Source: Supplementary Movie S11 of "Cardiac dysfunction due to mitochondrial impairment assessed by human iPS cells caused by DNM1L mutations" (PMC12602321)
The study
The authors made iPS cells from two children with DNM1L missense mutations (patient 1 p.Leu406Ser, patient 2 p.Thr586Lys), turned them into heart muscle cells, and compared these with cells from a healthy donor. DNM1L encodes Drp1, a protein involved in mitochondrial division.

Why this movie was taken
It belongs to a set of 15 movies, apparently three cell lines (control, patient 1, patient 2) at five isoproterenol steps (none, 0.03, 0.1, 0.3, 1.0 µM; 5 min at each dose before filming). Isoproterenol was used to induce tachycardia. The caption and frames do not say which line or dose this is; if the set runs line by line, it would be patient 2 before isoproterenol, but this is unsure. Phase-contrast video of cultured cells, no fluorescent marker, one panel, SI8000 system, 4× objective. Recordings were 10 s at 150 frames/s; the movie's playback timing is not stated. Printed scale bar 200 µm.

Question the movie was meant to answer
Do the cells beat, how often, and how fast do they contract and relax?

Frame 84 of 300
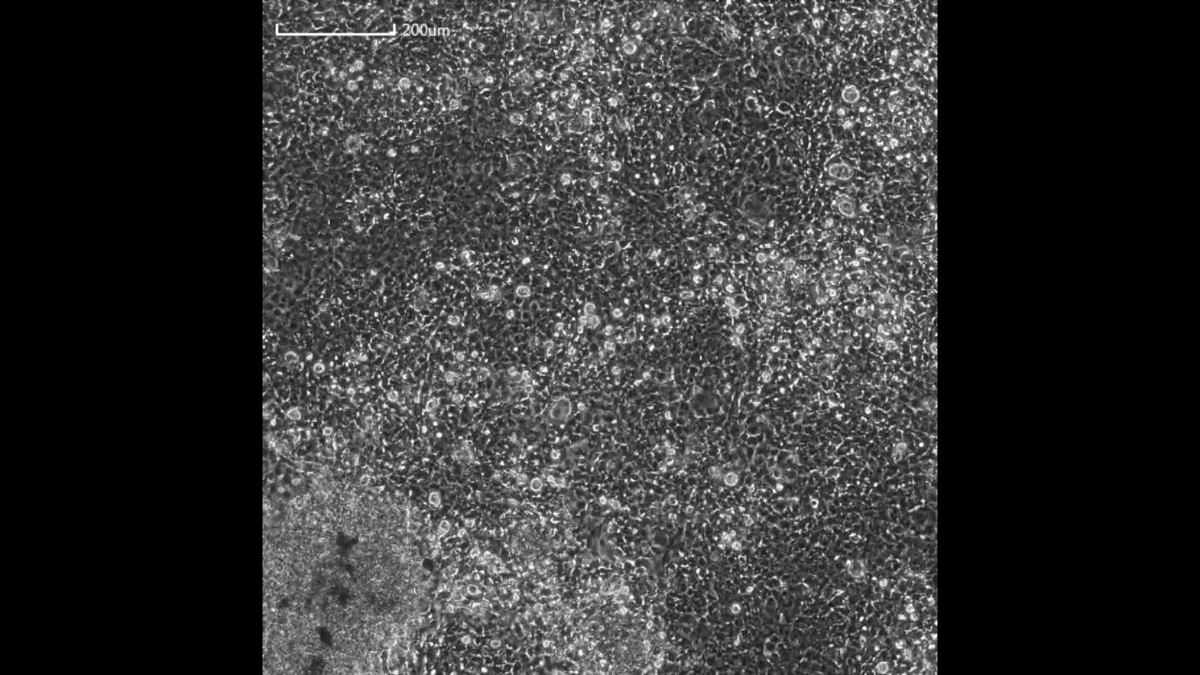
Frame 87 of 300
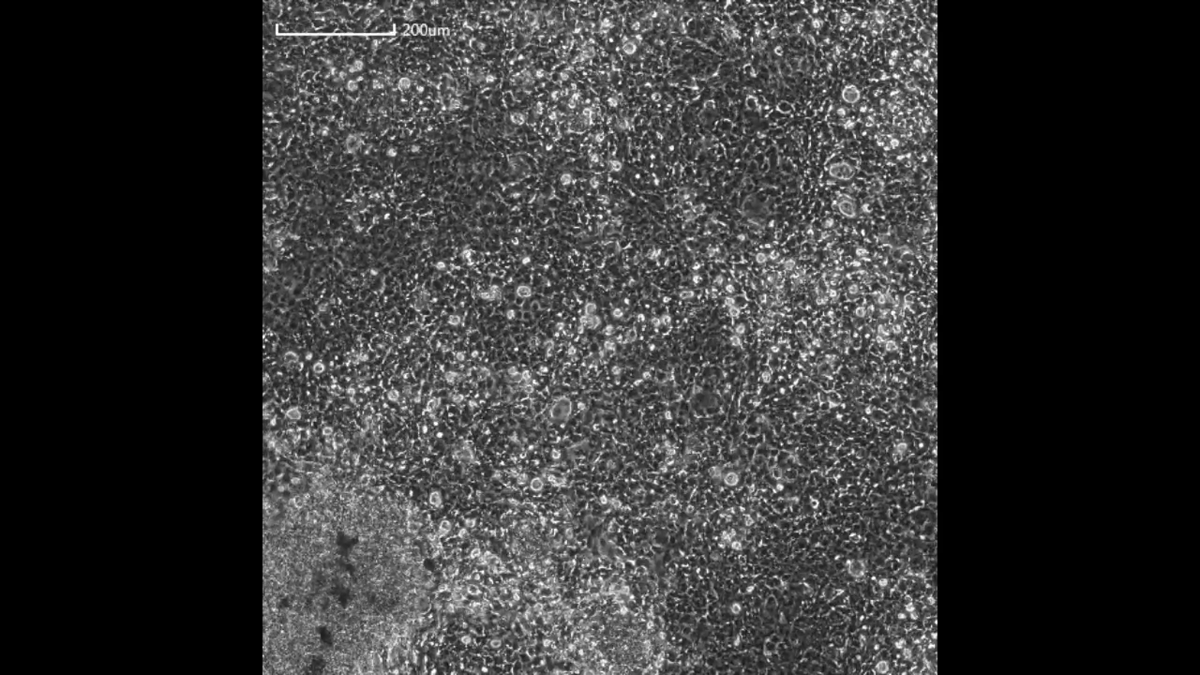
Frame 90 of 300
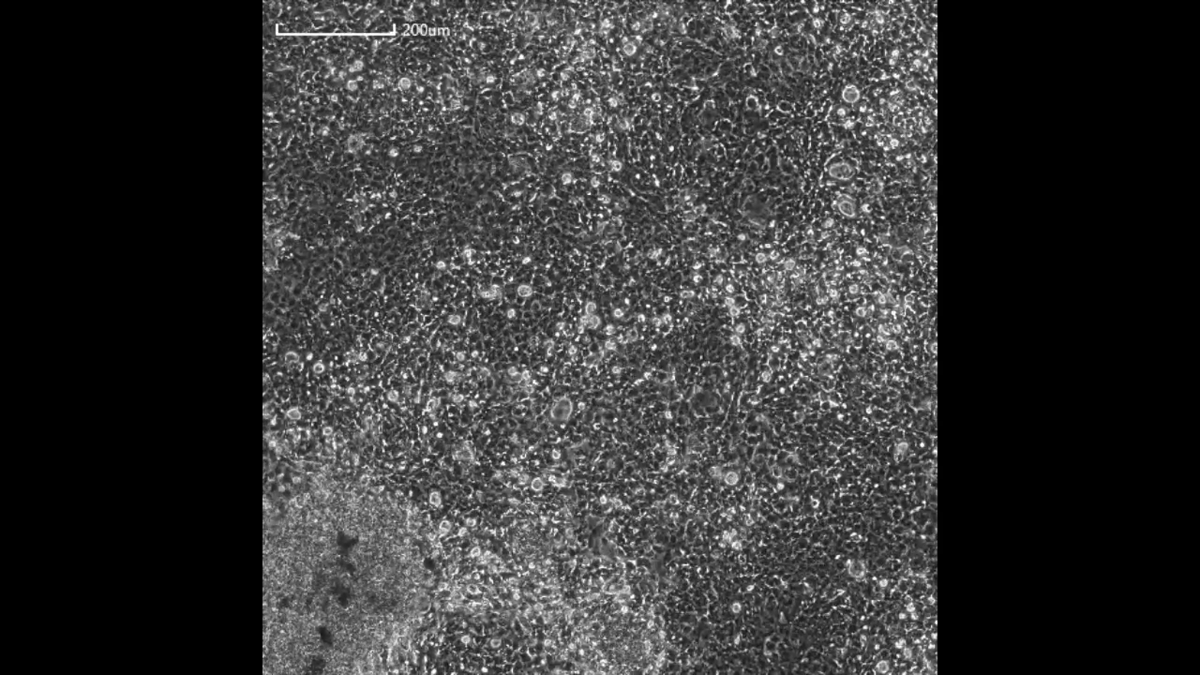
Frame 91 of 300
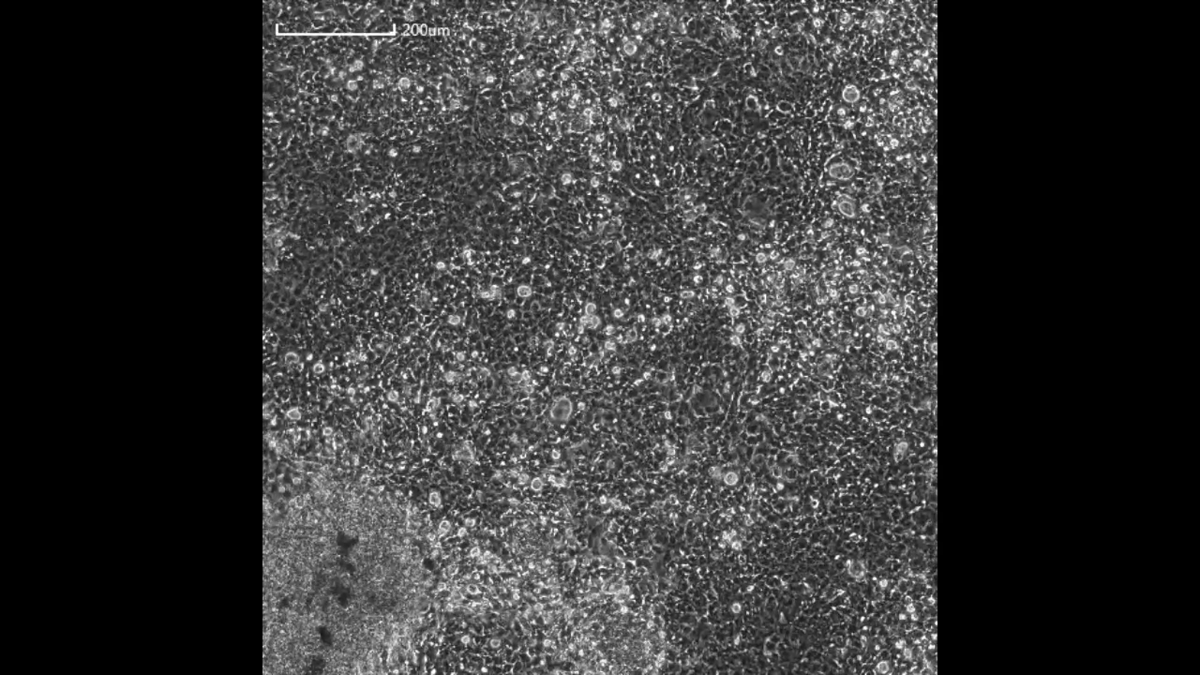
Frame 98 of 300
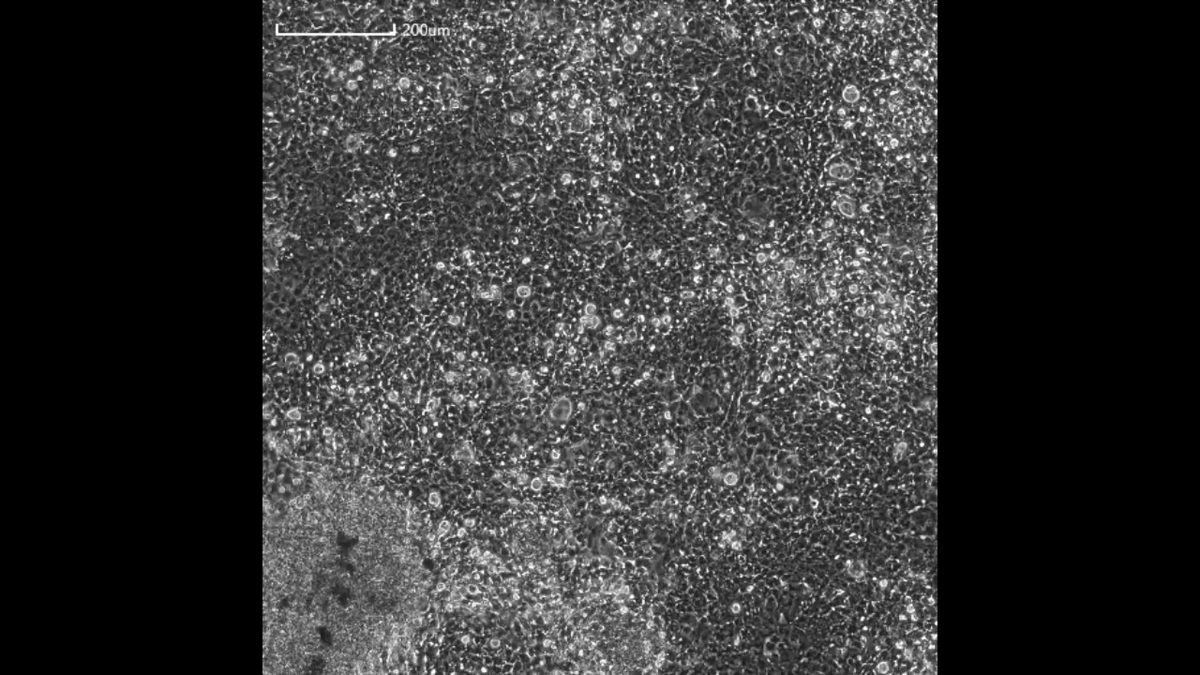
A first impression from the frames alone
The weak, slow-looking motion may be one deficit: small excursion with nearly normal relative kinetics. Mean peak displacement here is about 1.1 µm, against about 3 µm in S1. Mean contraction and recoil speeds are about 14–16 and 13–15 µm/s, against about 39 µm/s. Displacement and speed therefore both fall about 2.6–2.7-fold, and speed divided by displacement is nearly the same (about 13 per second in both). This revises my summary, which called the motion weaker and slower. Absolute µm/s could be read as slow calcium cycling or slow relaxation, but the sheet may simply move less far in about the same time. That would point to fewer or weaker force-generating cells, a stiffer or tethered sheet, or opposing pulls that cancel, rather than slow cross-bridge or SERCA kinetics. Limits: one field per line, line identity inferred from movie order, different beat rates, and movement that reverses in places, so path length exceeds peak displacement.

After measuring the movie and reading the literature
Weak heart-cell motion is also longer and uncoordinated
In the one field filmed, the patient-type heart-cell sheet moves about 2.5 times less and 2.3 times slower than the one control field, but it is not a smaller copy of the control beat: about half of the strongly moving area reverses direction within each beat, and the sheet stays contracted longer.

A sheet of heart cells can look slow because its machinery is slow or because it moves less far. The first reader saw that speed and displacement fall together in S11 relative to S1 and proposed the second. The arithmetic holds for this pair: 1.33 vs 3.41 µm, contraction 16.8 vs 40.2 µm/s, relaxation 16.2 vs 37.1 µm/s, with ratios of 12-13 vs 11-12 per second.

The main limit comes first. Registration shows S11, S12 and S15 are one field, as are S1/S5 and S6/S10. There is one field per line, without pacing, so cause and genotype are untested.

Within that limit, S11 has a different beat. It rises, pauses, then moves again, often the other way, before recoiling. In 3 of 3 beats over half of the strongly moving area reverses, against 0-1% in 6 of 6 S1 beats; early and late maps are uncorrelated in S11 (-0.01) and alike in S1 (0.89), though each repeats from beat to beat. S1's motion scaled down and compressed keeps one hump with no reversal, and still at most 1.4% at smaller amplitudes. So S11 is not a miniature S1 beat, and one whole-field ratio mixes two movements.

Part of the reader's idea survives. Where direction holds steady, the normalised upstroke is near normal (105 vs 96 ms) and normalised relaxation speed is not lower. But contraction lasts longer by every choice of pixels; without selection, local strain stays above half for 281-285 vs 196-198 ms. Slow beating could explain some of this. S12, beating at nearly S1's interval, is still longer at 254-264 ms, though it presumably contains isoproterenol. Strain falls 1.8-fold, less than displacement's 2.6-fold, so weaker shortening and opposing pulls may both contribute. Against a longer electrical beat, the paper's field-potential duration is not prolonged. The high ratios in S12 and S15 are partly noise.

Reversal is low in S1, S5 and S6 and intermediate in S10, so it is not unique to the S11 field.

The paper reports peak speeds and rate. Over 48 fields per line, patient 2 before drug is only 1.5-fold below control in contraction speed and not significantly different in relaxation speed, so S11 overstates the average. Fig. S5 plots similar waveforms; calcium decay is prolonged under pacing. Site-dependent motion direction, separate contraction and relaxation waves and passive stretch are described for such sheets on the same instrument (PMC7511828). I rate this a new case of a known kind, useful mainly as a caution that peak speed does not separate weak, long and uncoordinated beats.

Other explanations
1. Pure amplitude deficit with normal kinetics (reader): for, equal ratios, normal upstroke and relaxation speed in same-direction tissue; against, scaled-beat test, longer width, reversal, S12. 12% as a full account.
2. Slow calcium reuptake/relaxation alone: for, longer Ca T50 (Fig. 4c), longer width; against, S11 normalised relaxation not lower, and it does not explain excursion or reversal. The measure can see slow relaxation: S6 6.8 /s vs 10.9. 8% alone; possible component.
3. Beat-rate effect: may explain part of S11's extra duration; does not explain S12 (matched interval) or S15 (0.75 s interval, strain width 286-340 ms). Not excludable without pacing.
4. Compression/flow noise: codec freezes weak tails. In compressed controls, small motion alone raised the ratio to 12.4-16.5 /s, so part of the high S12/S15 ratios is noise. Noise does not give reversal (at most 1.4%) or this width (187-207 ms). Under 5% for S11.
5. Field layout, confluence, adhesion or stiffness rather than line: fully open, since there is one field per line.

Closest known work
PMC7511828 (nearest; opened in passages): SI8000 hiPSC-CM sheets; contraction starts at several sites, relaxation from the sheet's centre, motion direction and maximum contraction speed depend on pacing site, passive stretch suggested. Same kind of effect. Left as new: a reversed-area fraction and a scaled-beat test in one patient-type field. PMC12602321 (source, opened): same movies, lower speeds; no amplitude normalisation or direction. PMC5805275 MUSCLEMOTION (opened in passages): separates amplitude, velocity and timing, notes that standard methods measure only contraction or velocity and that monolayer contraction is heterogeneous; no DNM1L. PMC7324479, PMC13538398: seen in search only, not opened.

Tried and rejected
S12 and S15 as independent repeats: rejected, same field as S11. Same-direction pixel choice as the source of longer width: checked without selection, width remains. First S5 beat detection gave two onsets and wrong phases; redone. Ratio in S12/S15 as pure biology: partly noise. Keyframe jump near frame 251, first S11 beat after frozen frames and post-beat slow tails: treated as codec effects; first beat left out of direction analysis. Whole-field relaxation half-time (63 ms in S11, faster than S1's 88) not used because the peak falls in the second phase.

